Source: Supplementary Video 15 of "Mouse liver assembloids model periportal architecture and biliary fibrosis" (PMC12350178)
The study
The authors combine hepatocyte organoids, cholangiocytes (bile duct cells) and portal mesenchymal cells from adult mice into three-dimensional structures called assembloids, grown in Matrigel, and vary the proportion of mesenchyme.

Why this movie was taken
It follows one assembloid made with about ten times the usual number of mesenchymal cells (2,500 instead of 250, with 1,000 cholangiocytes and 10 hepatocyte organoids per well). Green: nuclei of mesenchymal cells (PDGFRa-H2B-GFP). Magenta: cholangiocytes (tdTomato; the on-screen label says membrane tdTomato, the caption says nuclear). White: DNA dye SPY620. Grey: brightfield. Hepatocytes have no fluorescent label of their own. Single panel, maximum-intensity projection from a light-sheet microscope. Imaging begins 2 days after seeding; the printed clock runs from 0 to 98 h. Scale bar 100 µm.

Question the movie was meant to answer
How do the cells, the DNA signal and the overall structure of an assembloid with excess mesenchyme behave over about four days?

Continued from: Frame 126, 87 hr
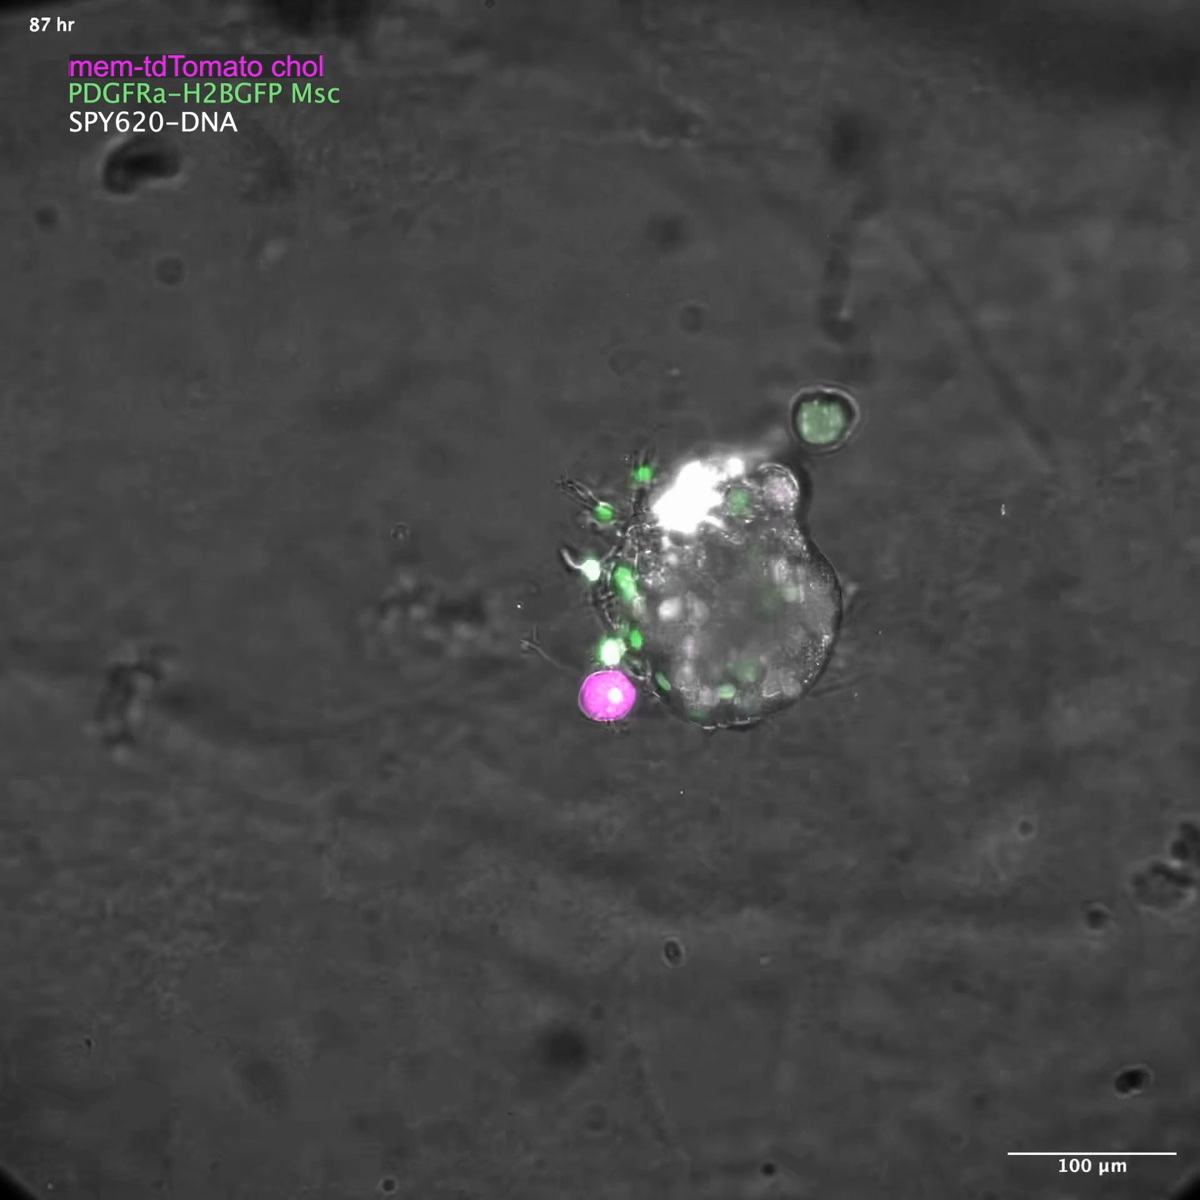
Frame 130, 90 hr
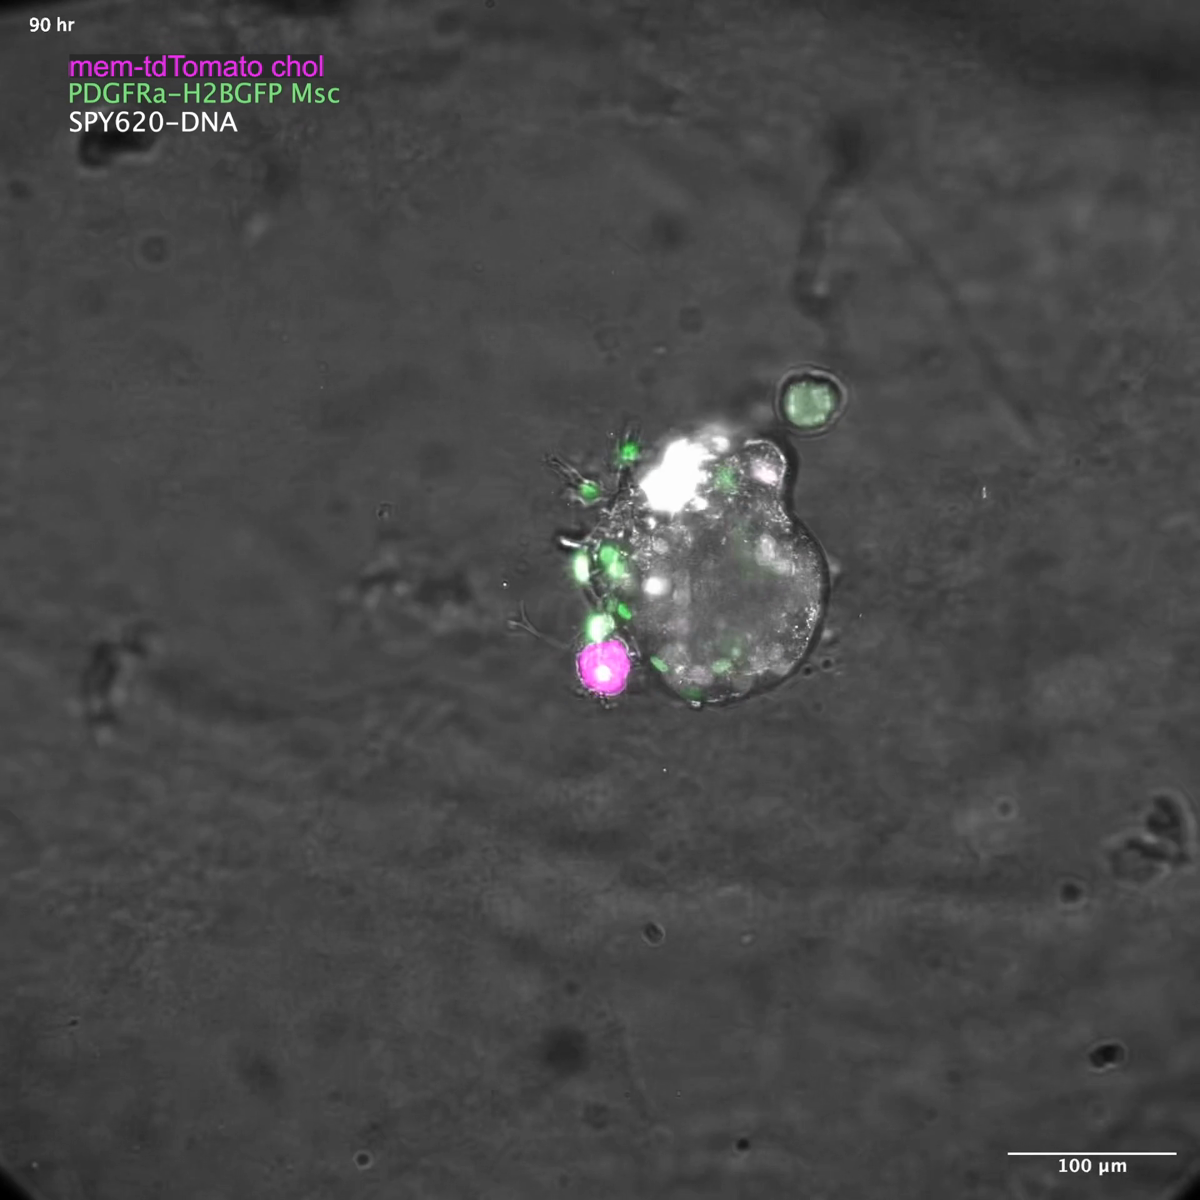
The long-stalked mesenchymal cell has finished pulling its nucleus back into the layer along the organoid, while its curved arm remains outside. By 88 h the compact H2B-GFP nucleus had stretched along the flank, and by 90 h it lies about 12 µm from its 87 h position relative to the organoid. It is also less saturated with DNA dye. A nucleus that can lengthen and move weakens my suspicion that this cell was dying; actomyosin pulling probably brought it in.

The cholangiocyte drew about 8 µm nearer the organoid, and its outline became less smooth at 89 to 90 h without a lasting loss of size. Mesenchymal tension could be pulling it in, though rotation is an alternative, and it still has not spread into a duct.

The dying patch did not expand, and its outer end stays hazy, as expected of dispersing chromatin. One nucleus within the organoid looks more compact and DNA-bright: perhaps condensation in another cell, or a depth change. The upper mesenchymal cells hold their spikes.

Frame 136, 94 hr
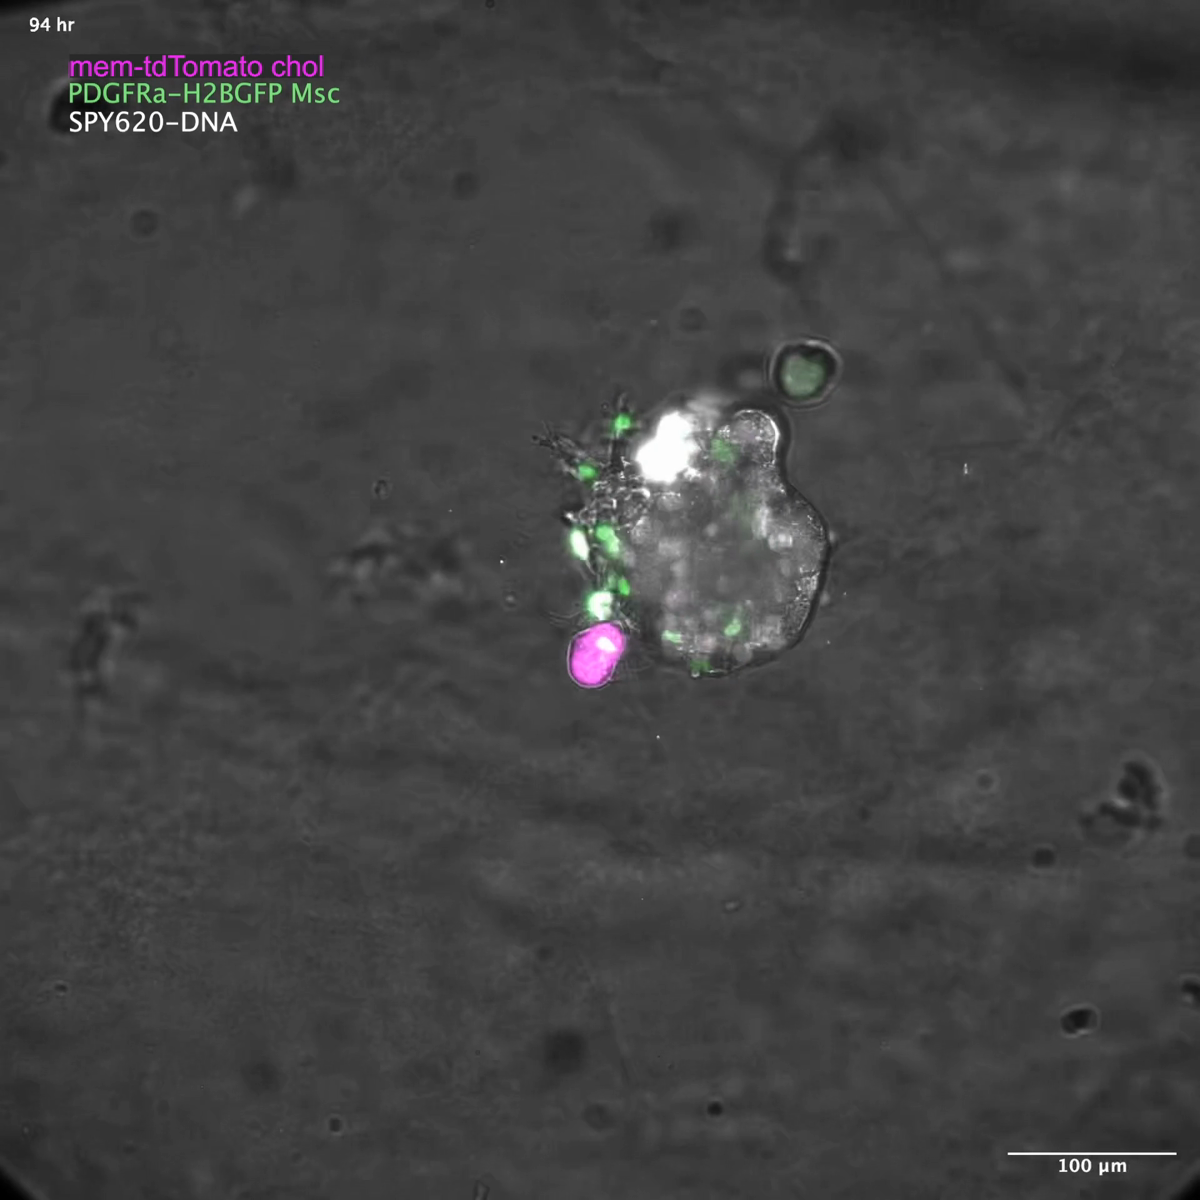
The cholangiocyte body is elongating, which argues against its death. It regained a smooth outline within about an hour and then lengthened gradually, from about 33 µm at 90 h to 41 µm at 94 h, with little change in width. Its DNA-bright spot shifted toward the mesenchymal side as the opposite end extended outward. Pulling through mesenchymal contacts could stretch it, or a cluster of cholangiocytes could be enlarging; rotation is also possible, and it still forms no duct.

Beside the dying patch, the mesenchymal layer has grown rounded, bubble-like bodies by 93 h. These could be blebbing mesenchymal cells or debris from dying cells nearby; the H2B-GFP nuclei there remain distinct, so these cells have not clearly fragmented. The fork beside the cholangiocyte and much of the curved arm are no longer visible, consistent with further retraction or depth loss.

The SPY620-DNA mass shrank slightly to about 40 µm. The single bright nucleus inside the organoid dimmed after 92 h and has nearly vanished by 94 h, as a dying nucleus breaking down might, though loss of depth is equally plausible. The organoid otherwise holds its outline.

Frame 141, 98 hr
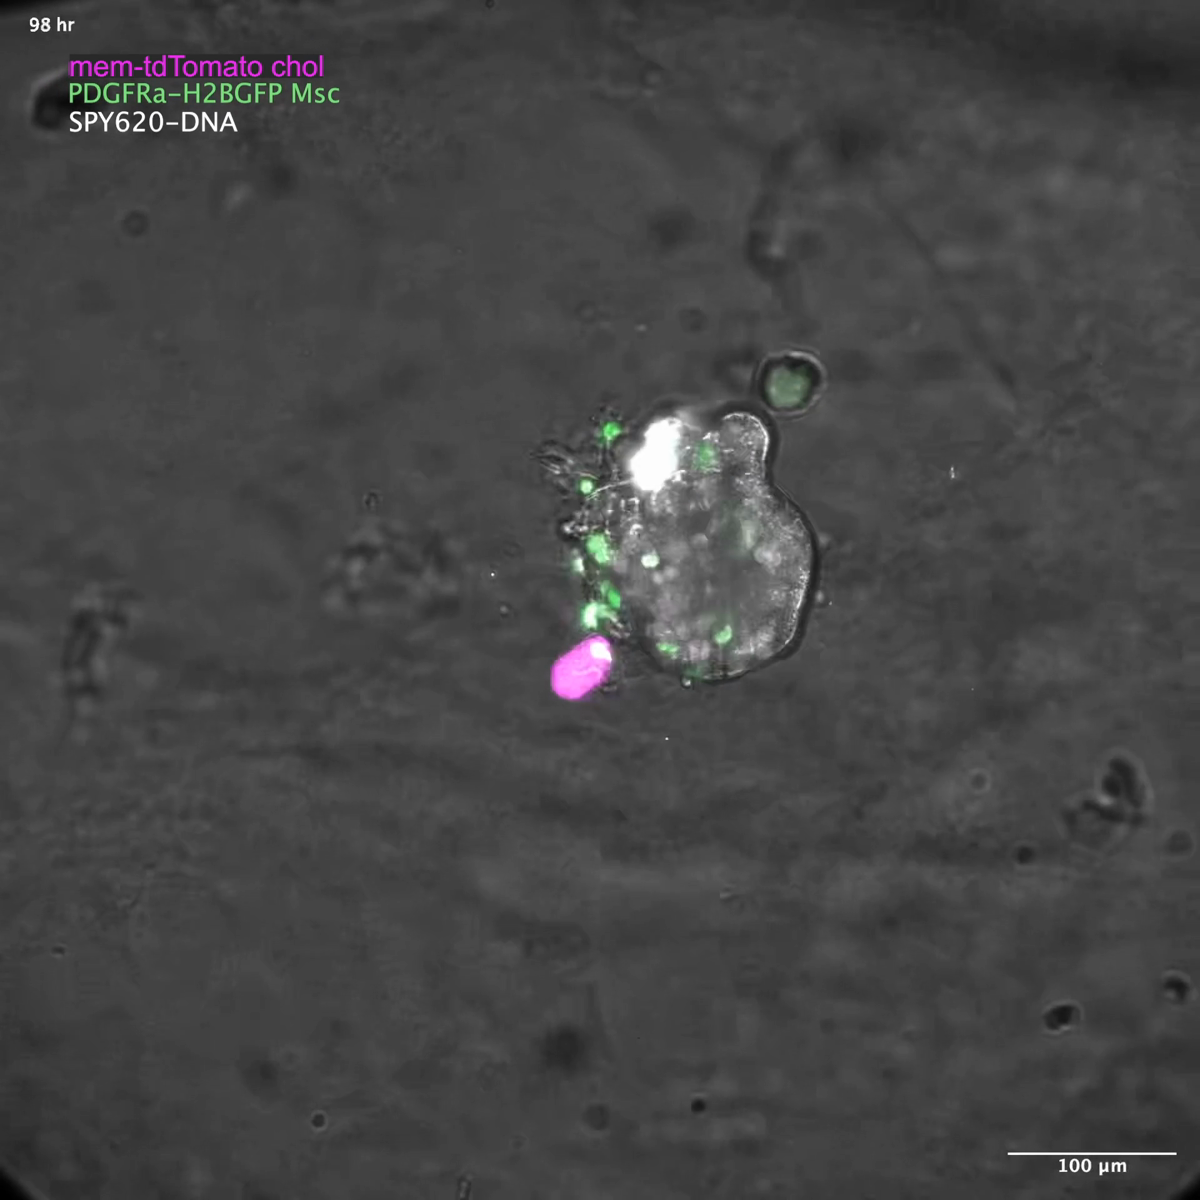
The mesenchymal layer ends the movie under strain, with some of its cells probably dying. The formerly long-stalked cell is the clearest case: the nucleus it had pulled back into the flank shrank to about a third of its 94 h area and dimmed by 98 h, reviving the suspicion that this long DNA-bright cell was failing. An upper cell's H2B-GFP nucleus changed from elongated to a small, round body. Apoptotic condensation and breakdown could explain both, as could rounding after detachment or lost depth. The upper spikes also look lumpier and less distinct.

Within the organoid's outline, a body with DNA and GFP-channel signal appeared at 96 h and became compact and round. It lies where the single bright nucleus had faded by 94 h, so it may be that nucleus back in view and smaller, or a condensing mesenchymal nucleus lying over it; projection cannot tell.

The SPY620-DNA patch thinned slightly without spreading, while the adjacent lobe lengthened modestly. The cholangiocyte body has stretched further, to about 45 µm, with its DNA-bright spot at the mesenchymal end, but shows no duct. Over four days, this assembloid's mesenchyme invaded, retracted and partly deteriorated; most of its hepatocyte organoid persisted, becoming taller and lobed, and it gained no visible ducts.

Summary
This assembloid models the liver's portal edge, where mesenchyme supports and restrains the epithelium through matrix, signals and contact. At 0 h, mesenchymal cells coated one side of an intact hepatocyte organoid, with one rounded cholangiocyte body docked there, probably a small cluster. From about 7 h they invaded the Matrigel, extending branched processes and then moving their H2B-GFP nuclei into them one after another as a chain, probably by actomyosin pulling. No division was clearly seen on that strand.

After about 36 h, retraction dominated: outer arms shortened, nuclei gathered near the organoid and its contour became uneven. A saturated SPY620-DNA mass appeared at the upper edge at 67 h and grew steadily to about 75 to 80 µm by 74 h, probably marking local cell death. It then stopped spreading, thinned from about 81 h and was about 40 µm long by 94 h, while a neighbouring lobe persisted. Mesenchymal cells kept probing and crawling, but some looked rounded or shrunken by 98 h. Most of the organoid remained. The cholangiocyte body lengthened from about 30 to 45 µm, mostly after 90 h, but never visibly formed a duct.

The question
The movie answers this partly. Mesenchymal cells invade (18 h), then largely retract and crowd one flank (46–98 h), without overgrowing the organoid. The DNA signal changes from scattered nuclei and spots to a large local mass (79 h), then a smaller clump (98 h), consistent with a limited burst of death. The organoid becomes lobed and irregular without collapsing; its outline grew from about 130 to 160 µm tall, which could be bulging rather than growth.

It cannot show that excess mesenchyme caused the damage, because this is one assembloid. The paper's Supplementary Videos 6 and 7 of periportal assembloids, presumably at the usual ratio and filmed over the same days, help only partly. Mesenchymal cells invade the gel there too, and in Video 7 they still extend with nuclei along their arms at the end, so lasting retraction may be particular to this assembloid. Neither shows such a large DNA mass within the organoid, though Video 6 has a smaller saturated clump; display settings may differ. Hepatocytes are unlabelled, projection hides depth, and dye aggregation or imaging stress is not excluded; a related live DNA dye causes light-dependent DNA damage [PMC10509460].

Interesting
1. The detached GFP-positive body came closer to the organoid, from roughly 225 µm centre to centre at 0 h to 130 µm at 46 h, then to about 110 µm by 98 h. Four more distant bodies kept their spacing while these two converged, suggesting local traction through the gel. In Video 6, detached GFP- and tdTomato-positive bodies also approach and come to lie within the organoid's outline, so attraction does not need excess mesenchyme; here the body came close but did not visibly join. Confidence is moderate for convergence, low for its cause. Beads in the gel, with and without myosin inhibition, would test it.

2. The DNA mass grew over about seven hours beside mesenchymal cells, then stopped. GFP-positive bodies lay in and beside it when it first appeared, so the dying cells may include mesenchyme as well as hepatocytes. Death is fairly likely; its cause and the cells involved are uncertain. A hazy DNA-bright patch in the same upper region at 52–57 h may have been an early sign or a depth change. Hepatocyte labels, caspase and membrane-integrity reporters, and matched low-mesenchyme assembloids would help.

3. Mesenchymal nuclei stayed concentrated on the cholangiocyte-bearing side and upper surface throughout, with a few crawling along the lower surface late. A cholangiocyte-derived cue could hold them there, or initial seeding could explain it. Uneven coverage is clear, its cause is not. Varying cholangiocyte position or omitting these cells, with three-dimensional tracking, would distinguish the two.

